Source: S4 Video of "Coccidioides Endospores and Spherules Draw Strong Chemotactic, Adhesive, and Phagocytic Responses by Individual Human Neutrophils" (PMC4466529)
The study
The authors use two micropipettes to pair single, initially quiescent human neutrophils with single fungal particles, and assess chemotaxis, adhesion and phagocytosis separately.

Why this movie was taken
It is one of the phagocytosis experiments with spherules, the large parasitic form of the fungus (typically 15–60 µm); this one is mature. The spherules were inactivated with thimerosal. The buffer contains 10% heat-treated autologous serum. The target is first tested near the cell without contact, then brought into contact and released from its pipette. The text implies that the right pipette holds the cell. The donor is not stated for this movie. Single-panel transmitted-light video, 63× objective, room temperature, no fluorescent marker. Cells and targets are picked up from the chamber bottom and lifted, so focus and field may change. Sped up about 90 times; the whole experiment took about 40 min; no clock is printed. Scale bar 10 µm.

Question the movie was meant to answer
How, if at all, does a single neutrophil respond to a mature spherule, at a distance and on contact, and how does the cell's shape change over time?

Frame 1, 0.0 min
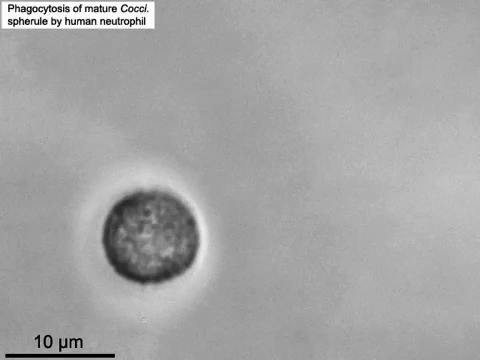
The system is a pair: one human neutrophil and one mature, thimerosal-killed *Coccidioides* spherule. Only one partner is in view, and it is probably the neutrophil. It measures just under 9 µm across, the size of a resting human neutrophil and well below the usual 15–60 µm of a spherule. Its interior is also finely mottled, as expected from granules and a lobed nucleus, though an undersized spherule cannot be excluded from one frame.

Resting neutrophils are kept round by cortical tension, with spare membrane stored in surface folds. Heat-treated serum should have largely lost complement activity but keeps antibodies. A spherule nearby would therefore probably release little C5a to attract the cell, since inactivated complement cannot generate it. On contact, Fcγ receptors could bind antibody on the wall, and receptors such as CR3 or Dectin-1 could bind exposed β-glucan. Either route could drive actin-based protrusion around the target, and a large spherule would test how far one cell's membrane can stretch.

For now the cell appears quiescent: its outline is smooth and circular, with no pseudopod, front or rear. No pipette or second particle is visible, so nothing has yet tested it, and this round shape is the baseline for any later response.

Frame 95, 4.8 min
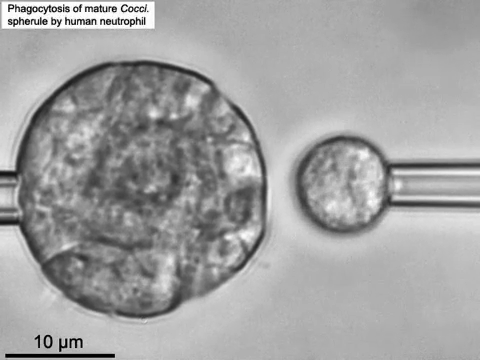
The neutrophil stays quiescent with the spherule close by, so this no-contact test shows no chemotactic response so far. The right pipette has picked up the round cell, supporting the earlier identification. From 1.6 min it faces a spherule about 23 µm across, at a gap of roughly 3 µm. For some three minutes its near side forms no pseudopod and its body stays round at just under 9 µm. Its granular interior shifts from frame to frame, probably cytoplasmic motion or slow rotation, whereas the killed spherule's compartmented contents, perhaps packed endospores, keep their pattern.

In other work, neutrophils push pseudopods toward complement-activating particles across similar gaps. The silence here fits low C5a in heat-treated serum, with no other effective attractant from the killed fungus, though an unresponsive cell is not yet excluded.

Geometry will limit any engulfment: the spherule's surface is about seven times the resting cell's apparent area, beyond the roughly threefold expansion known for neutrophils.

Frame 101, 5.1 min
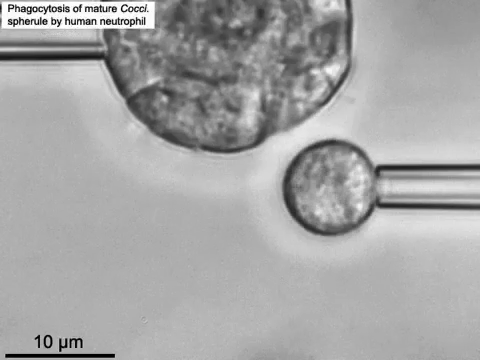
The neutrophil remains quiescent while the spherule is moved to present a different part of its wall, still without visible contact. The pipette carries the spherule about 17 µm sideways, mostly in one quick step, and its internal pattern travels as a unit, as expected of a rigid, killed particle. The cell then shifts slightly together with its own pipette, so it is being carried rather than crawling.

A slightly indented stretch of wall now faces the cell across roughly 2 µm. The wall outline looks fainter there; thinning before endospore release is possible, but so is a simple change in wall angle. A small attractant such as C5a would diffuse across this gap in under a second, yet the cell stays round, with no pseudopod toward the new face. This weakly extends the no-chemotaxis result, since polarization can take tens of seconds. Wall-binding receptors remain untested until the surfaces touch.

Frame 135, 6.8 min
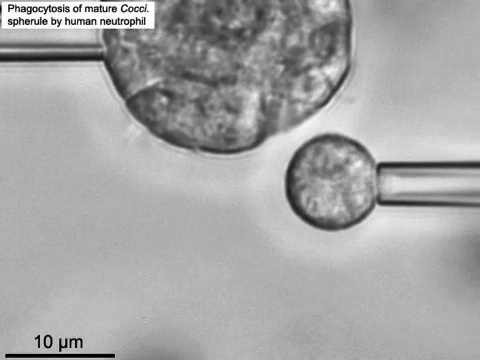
The neutrophil stays quiescent for about another 1.7 min beside the newly presented wall, which makes the no-chemotaxis result firmer. My last note cautioned that polarization can take tens of seconds; that time has now passed. The cell is still round at just under 9 µm, with no pseudopod or flattening toward the spherule, although the gap is only about 2 µm. Its slight upward shift roughly follows its pipette, so it is not crawling.

Inside the cell, a darker patch appears on the spherule side by 5.4 min and stays, while the finer granularity keeps changing. It could be a nuclear lobe brought into view by rotation or a small focus change; without any protrusion, it is not evidence of polarization.

The indented wall neither opens nor visibly releases contents. Too little active attractant remains the likeliest explanation, but only a response on contact would show that this cell is competent.

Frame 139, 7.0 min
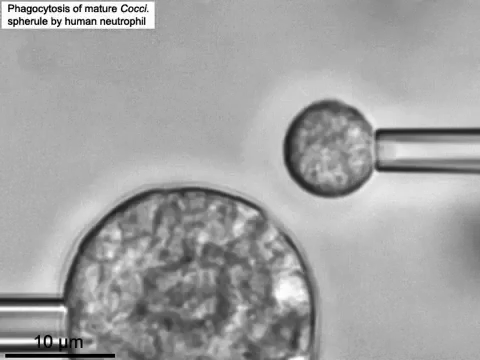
The neutrophil stays quiescent while the spherule is moved around it, so it now faces the fungus from its opposite flank, still without contact. Within seconds the spherule leaves the focal plane and reappears about 26 µm away, too fast for anything but manipulation. The cell rises about 3 µm with its own pipette. It is still round at about 9 µm, without a pseudopod. Faint unevenness along its top, away from the spherule, is probably motion or focus.

The wall now facing the cell across about 4 µm looks smooth and continuous, without the earlier indentation. The spherule keeps its orientation to within a few degrees and its width of about 23 µm, so the same killed particle was carried around the cell rather than turned, and its different internal pattern reflects another focal depth. The indented stretch therefore faces away from the cell, which now samples a fresh region of wall.

Any attractant gradient would now come from a new direction, but seconds are too few to judge the cell's answer. Wall receptors remain untested.

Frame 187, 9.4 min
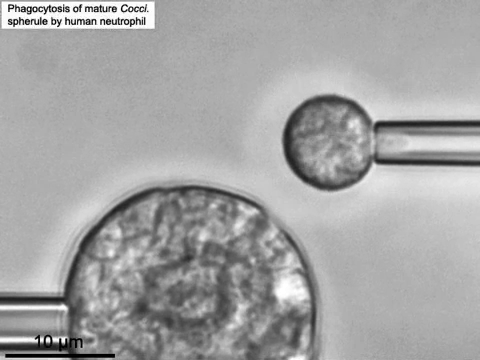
The neutrophil stays quiescent for another 2.4 min with its opposite flank toward the spherule, long enough to count as a further negative chemotaxis test. Across roughly 4 µm its free surface stays smooth and round, with no pseudopod, and the faint unevenness on its top is gone, so that was not the start of a protrusion. Its small rise again follows its pipette.

The only shape change is at the held side: a faint rounded tongue of the cell inside the pipette mouth appears to lengthen from about 2 to 3 µm. It points away from the fungus and is probably cortex and cytoplasm creeping passively under holding suction, rather than a chemotactic front.

The neutrophil's granular pattern keeps rearranging while the spherule's stays fixed, consistent with fluid cytoplasm beside a rigid, killed particle. Silence toward successive wall regions argues against one inactive patch explaining the result, and favours too little attractant overall. Competence and contact recognition remain untested.

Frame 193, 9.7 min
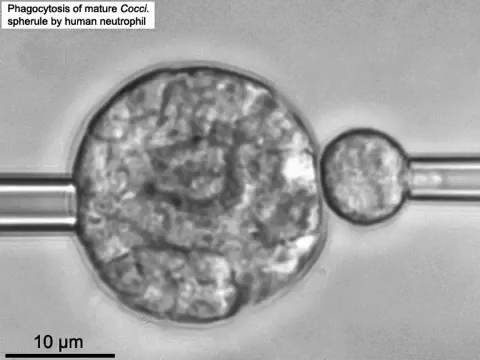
The neutrophil now meets the spherule wall, so the experiment moves from sensing at a distance to recognition by contact. The pipettes first line the two up across about 5 µm, and the spherule is then pushed across the gap within a few seconds, so the cell did not reach for it. The outlines touch at 9.7 min, but both partners are still held, so adhesion is unproven.

The cell body is still round, with no lip or cup around the contact. That says little yet: contact is only seconds old, and Fcγ receptors binding wall-bound antibody, or CR3 and Dectin-1 binding exposed glucan, probably need longer to cluster and trigger actin assembly. The cell's tongue in the pipette looks more granular and its neck slightly tapered, but this began before contact, fitting suction rather than a response.

The spherule keeps its internal pattern after refocusing. A notch shows in its wall away from the contact, possibly the earlier indentation, so the cell is touching smooth, intact wall.

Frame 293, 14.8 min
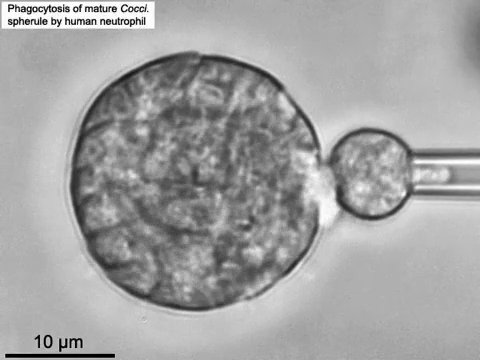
The neutrophil begins to respond locally to the fungus about three minutes after the surfaces were brought together, while both partners are still held. At first its body stays round against the smooth wall. By 12.7 min its near face has flattened, and by 13.6 min it is indented: its dark outline has drawn back about 0.8 µm, and pale, granule-free material appears in the narrow gap. A clear pseudopod growing at the contact would push the cell body back in this way when neither partner can move, although suction, which lengthens the tongue in the pipette to about 3.5 µm, may add to it. The lag is plausibly the time that Fcγ or lectin-type receptors need to cluster and trigger actin assembly.

At about 13.8 min the spherule's pipette is gone. The killed particle briefly leaves focus, yet by 14.1 min it is back against the cell and stays there, which suggests adhesion. Its changed interior is best explained by a new focal level and does not show that it turned.

The pale zone outside the wall widens from 14.0 to 14.8 min along one side of the contact, which fits a growing pseudopod. A bright compartment already lay inside the spherule at this spot, so a thinned or opened wall with protruding contents is not excluded. No granular rim covers the fungus yet, so engulfment has not clearly begun.

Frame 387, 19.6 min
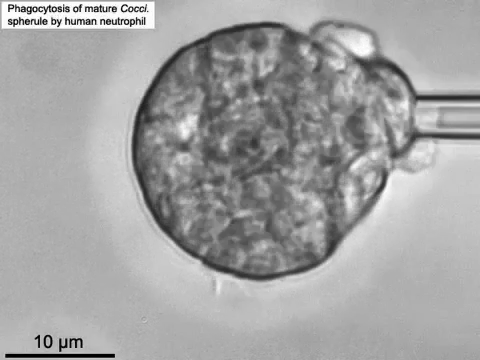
The neutrophil has switched from a local response to overt phagocytosis. The clear zone at the contact swells into a rounded lobe by 15.3 min, at 15.6 min a broad granular neck joins cell and spherule beside it, and by 17.2 min most of the round body has collapsed into a cap on the fungus. The spherule is drawn toward the pipette mouth (gap about 7.5 µm, 3.5 µm by 17.5 min, just under 3 µm by 19.6 min) and follows the cell, so adhesion is now convincing. Receptors, probably Fcγ or CR3, likely drive actin protrusion while myosin and cortical tension pull the target in. The tongue in the pipette largely withdraws by 16.4 min, as expected if the cell recruits its material.

The killed particle also rotates by roughly 20° until about 16.6 min and swings back by 17.7 min, as if the pull first acted on one side of the attachment and then evened out.

After that, change is slower: clear, granule-poor lobes grow and shift at the cap's margins, the largest about 6 µm along the spherule's shoulder. They are probably pseudopods, though blebs are possible. The growth of the contact zone into a lobe favours a neutrophil origin, although an opened wall remains possible.

Contact, not distance, triggered this competent cell. The far wall still looks uncovered.

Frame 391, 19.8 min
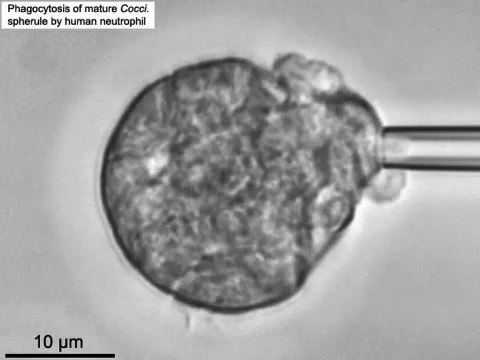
The neutrophil keeps its grip on the spherule but gains no clear ground in these few seconds. Cell, fungus and pipette shift together by about 4 µm, so the holder is being moved. The spherule no longer has a pipette of its own, yet it follows without separating or turning. This strengthens the case for firm adhesion, probably through several receptor types linked to the actin cortex.

The cap's edge is still being remodelled. The large lobe on the spherule's shoulder looks more granular and crinkled but has advanced by no more than about 0.5 µm, while the smaller lobe beside the pipette looks rounder. Granules entering a clear lobe would fit cytoplasm filling a pseudopod or bleb, but the spherule's interior also changes texture, so a focus shift may explain much of this. The cell's tongue stays near 2 µm, and the far wall still looks uncovered.

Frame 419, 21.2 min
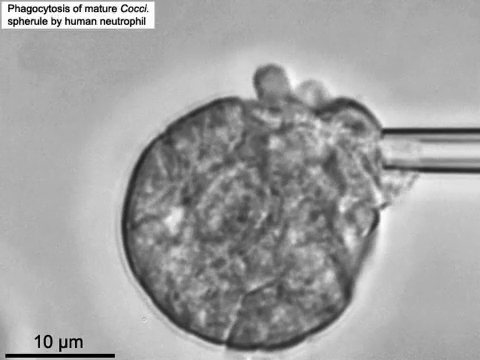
The neutrophil again turns the spherule while holding it. Over 1.4 min the killed particle rotates by roughly 15–20°, its wall notches and internal bright patch moving together, while the pipette stays put. Most of the turn comes in the first minute and then slows. It centres on the cap, swinging the far wall by up to about 5 µm and bringing the spherule's lower flank nearer the pipette. Uneven actomyosin pull across the adherent cap is the likeliest cause, though suction, gravity or drag on a flexible attachment could help.

The cap does not clearly advance over the wall. On the shoulder, the broad lobe resolves into a smooth, round knob about 3.5 µm wide and a smaller, paler one, both standing away from the fungus. That shape makes blebs, pushed out by contraction where membrane leaves the cortex, more likely than I suggested. The lobe beside the pipette becomes a ragged sheet, perhaps squeezed by the turning spherule. The far wall still looks uncovered.

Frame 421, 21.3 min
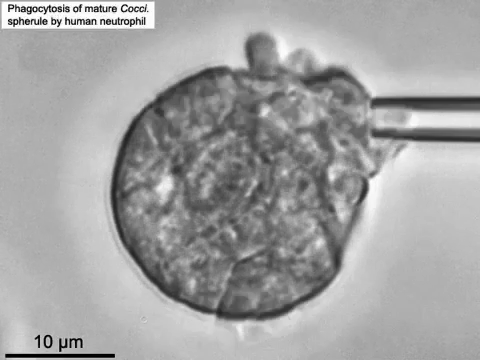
The neutrophil keeps firm hold of the spherule but makes no visible progress around it in these few seconds. Cell, fungus and pipette all move together by about 3 µm, so the holder was moved. The spherule's wall notches and internal bright patch keep their places relative to the cap, so the slow turn I described adds nothing measurable here. That the unsupported particle follows without lag or tilt again points to a stiff, multi-receptor attachment.

The knob on the shoulder looks more columnar and still stands off the wall; with motion and focus changing, this does not separate bleb from pseudopod. The tongue in the pipette is about 3.5 µm in both frames, longer than the 2 µm at 19.8 min, probably because suction has drawn cell material back in.

Pale material outside the notched far wall is now easier to see. It may be wall fragments or leaked contents and, lying far from the cap, is probably not neutrophil. The remaining far wall looks uncovered.

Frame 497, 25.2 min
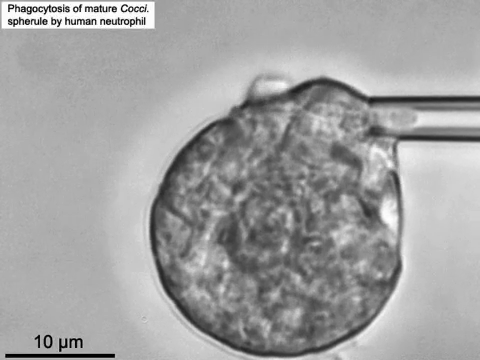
The neutrophil continues pulling and turning the spherule, but its cap still does not clearly spread over new wall. Over about 4 min the killed particle swings roughly 20–25° in the same sense as before, at a slower average rate. It also shifts by more than 4 µm, so its flank now tucks beneath the stationary pipette. Uneven actomyosin contraction across the adherent cap would explain this, with gravity or suction possibly helping.

The knob on the shoulder sinks from nearly 4 µm tall at 21.3 min to a broad, pale dome of about 2 µm. Its reabsorption and lack of wall-hugging favour a bleb, though a failed pseudopod or tilting out of view remains possible. The rest of the cap smooths into a low hump. Its far edge moves with the turning wall, implying little true advance. Below the pipette, the ragged sheet becomes lobed, then compact.

The tongue lengthens only slightly, to about 4 µm. Most of the spherule still looks uncovered, consistent with stalled engulfment limited by membrane.

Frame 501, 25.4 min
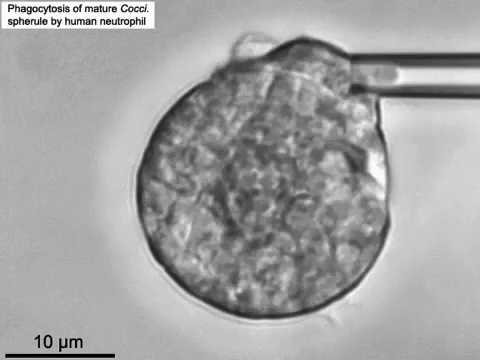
The neutrophil holds the spherule firmly through another move of the pipette but makes no measurable gain around it. Cell, fungus and pipette travel together by about 4 µm within seconds, far faster than the earlier slow turning. The spherule keeps its place against the cap to within roughly 0.5 µm, without detaching or clearly turning, which again fits a stiff attachment through many receptors. The pale dome on the shoulder and the 4 µm tongue in the pipette are essentially unchanged.

A refocused view is informative here: a fine arc runs beneath the cap and continues the spherule's curve. It is probably the fungal wall, with the neutrophil as a layer up to about 3.5 µm thick outside it. If so, the cell is spread on a largely continuous wall, which weakens my earlier suggestion of an opened wall at the contact. The altered internal texture of the spherule is best explained by the new focal depth. Most of its wall still looks uncovered, though a very thin lamella could escape detection.

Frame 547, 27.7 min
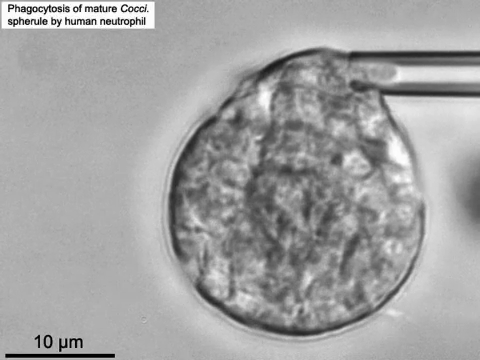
The neutrophil pulls its adherent cap smoother and keeps turning the spherule, but most of the fungus remains uncovered. The pale dome on the shoulder shrinks from about 2 µm and is gone by roughly 27 min, leaving a thin, crinkled layer against the wall. That fits a bleb being retracted as actin and myosin rebuild beneath its membrane, though a failed pseudopod or tilting remains possible.

The killed particle turns another 13–17° in the same sense and slides about 3 µm farther beneath the nearly stationary pipette, slowing markedly after 27 min. Uneven cortical contraction probably does this, and the slowing may mean the cap is nearing its shortest length or the spherule is jamming against the pipette mouth.

The cap's edge moves slightly more than the spherule turns, so it may have gained 1–2 µm of wall, but refocusing makes this uncertain. The unchanged 4 µm tongue suggests that little material was recruited from the pipette.

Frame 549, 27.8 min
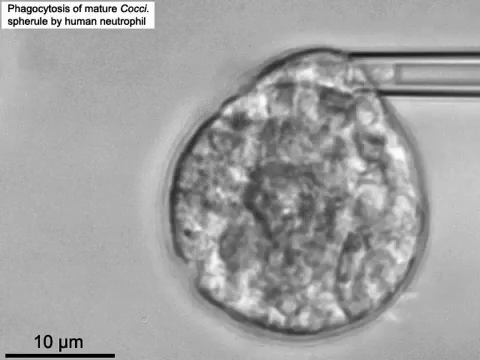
The neutrophil makes no measurable advance in these few seconds. The cap's height, the spherule's far-wall notch and the 4 µm tongue in the pipette all keep their places, so the widespread change in internal texture reflects a new focal plane.

That plane again shows a fine arc under the cap, continuing the spherule's curve, with a cell layer of roughly 3 µm outside it. This supports my reading that the neutrophil is spread over largely continuous wall. A slanting edge also crosses the pipette mouth, so the spherule or adherent cell overlaps it in depth, which could help explain why turning had slowed.

On the flank below the pipette, a smooth grey band about 1 µm thick now runs unbroken for some 10 µm. The bare spherule showed the same kind of band when it was out of focus before any spreading, at 9.6 and 13.7 min, so this is most likely defocused fungal wall and gives no evidence of a thin neutrophil sheet. The opposite, notched wall shows no clear cell layer either, so engulfment still appears incomplete.

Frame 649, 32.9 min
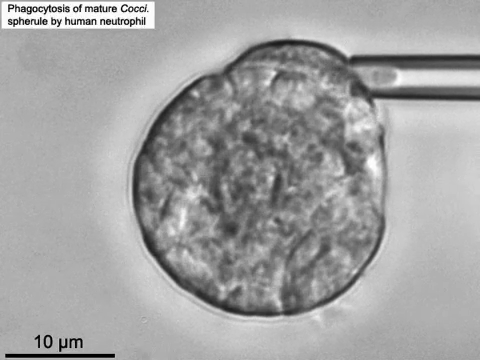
The neutrophil keeps its grip and stays active at its margin, but engulfment still stalls. The killed spherule reverses its earlier turn: it swings back about 3.5 µm from beneath the nearly stationary pipette and rotates roughly 10–15°, mostly before 29.5 min. Changing actomyosin tension across the cap, or release of the jam I suggested, could explain this. It also rises nearly 2 µm, fitting continued inward pull.

Beside the pipette, the cell's margin bulges into a rounded, clear knob about 2 µm wide by 30.4 min, which flattens and is gone by 32.9 min. Such growth and loss without wall-hugging favours a bleb. Meanwhile the main cap becomes a smoother dome with a sharp cleft at its edge, as expected if cortical tension is rounding the cell instead of spreading it.

In sharper focus, the smooth grey band on the flank disappears, so it was probably defocused wall. The tongue stays near 4 µm and most wall looks uncovered.

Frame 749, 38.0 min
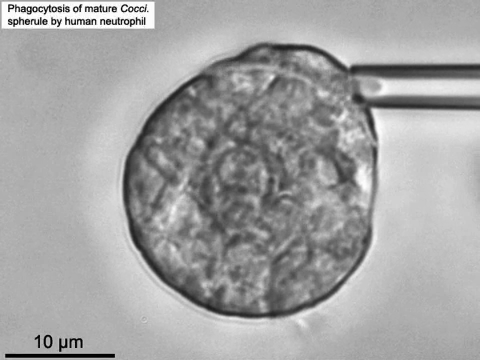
The neutrophil remodels one edge of its cap and may gain a little wall there. From about 34.7 to 36.5 min the cap's dark edge draws back by roughly 2 µm at the shoulder, while a pale, rounded lobe rises in the sharp cleft and stands about 1 µm off the wall. By 37.2 min the lobe has faded to a faint fringe, and by 38.0 min the cap's outline runs down through its place and the cleft is gone. Allowing for the spherule's small turn, the edge then lies about 1–2 µm beyond its position at 32.9 min, although a focus shift near the end makes this uncertain. The lobe could be a clear pseudopod that settled onto the wall and filled with cytoplasm, or a bleb that the cortex took back. Either way, the cap is not only rounding up.

The tongue in the pipette withdraws steadily from just over 4 to 3 µm from 34 min on, as if the cell were drawing on its membrane and cytoplasm; weaker suction could do the same. Below the pipette, a thin, tapered layer shows against the flank, probably neutrophil, but its tip scarcely advances after 33.8 min.

The spherule turns only a few degrees and remains firmly held. Most of its wall still looks uncovered, fitting a membrane-limited engulfment.

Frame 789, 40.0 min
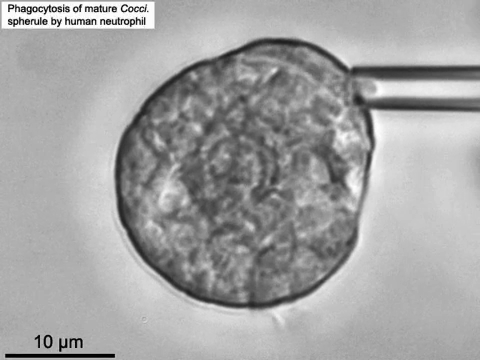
The neutrophil keeps redistributing itself over the spherule, but engulfment remains incomplete at 40 min. A small peak on the cap is smoothed into a low dome by about 39 min, and the remodelled edge at the shoulder becomes a continuous, darker outline. That fits cytoplasm filling the thin margin while cortical tension evens out the surface. No further advance is measurable, so the small and uncertain gain at 38.0 min is not extended.

The tongue in the pipette shrinks from about 3 to 2.5 µm, probably as the cell reclaims material, although weaker suction could contribute. The killed particle turns about 5° and shifts by about 1 µm, continuing its swing out from beneath the pipette, probably under uneven tension across the firmly attached cap.

Most wall still looks uncovered. Contact therefore triggered adhesion and real phagocytic effort, but one cell has not visibly enclosed this target, as its limited membrane would predict; a very thin lamella could escape detection.

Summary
A neutrophil recognizes a particle through surface receptors, then uses actin to spread over it and actomyosin tension to pull it in. Here a quiescent cell just under 9 µm wide faced a killed spherule about 23 µm wide. From 1.6 to 9.4 min, across gaps of about 2–4 µm and with different wall regions presented, the cell stayed round.

The surfaces were brought together at 9.7 min. While both partners were still held, the cell's near face flattened by 12.7 min and became indented by 13.6 min, and a clear zone grew at the contact after release at about 13.8 min. A granular neck joined cell and fungus by 15.6 min, and by 17.2 min the cell had collapsed into an adherent cap, drawing the spherule toward the pipette. Progress then stalled: marginal lobes rose and sank, and the cell turned the spherule one way until about 27 min, then partly back. One cap edge was remodelled between 35 and 38 min, gaining perhaps 1–2 µm. At 40 min most wall still looked uncovered. Membrane supply is a likely limit, but this movie does not test it.

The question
The movie answers this partly. The distance result is clear for this pair: the cell formed no pseudopod toward the spherule through 9.4 min, and its later activity shows it was competent. In related work, serum heated to 52°C or more abolished neutrophil chemotaxis to zymosan; after 52°C treatment, targets brought into contact were still readily engulfed (PMC3551912). Contact here triggered a local shape change after about three minutes, then firm adhesion and phagocytic spreading (15.6–17.2 min). The cell went from a sphere to a lobed cap (19.8 min), then a smoother cap (27.7 min) and a low dome (40.0 min), without visible enclosure. The delay is approximate, because close apposition at 9.7 min need not mean firm receptor contact. A very thin lamella could be missed, and one pair cannot establish typical behaviour or identify the receptors.

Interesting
1. The cell turned its target by roughly 20° and back between 15.6 and 17.7 min, then by about 55–60° between 19.8 and 27.7 min, and partly reversed it afterwards. This could reflect uneven, shifting actomyosin tension across the cap. I am confident of the turning, less so of the cause, since suction, gravity or jamming could contribute. Myosin inhibition and repeats at zero suction would test it.

2. The first response was local: the near face drew back about 0.8 µm as a pale zone filled the contact (12.7–13.6 min). Neutrophils push zymosan outward by about 1 µm before engulfing it, but antibody-coated beads hardly at all (PMC3029235). With this spherule clamped, the same kind of pseudopod would push the cell back instead. Confidence is moderate, because suction could also shorten the cell; labelled actin would decide.

3. The tongue in the pipette shortened as the cell engaged (by 16.4 min) and again late (about 4.2 to 2.5 µm, 34–40 min). The cell may draw in this material as cortical tension rises. Confidence is low because suction was not shown; recording pressure while measuring tension would test it.

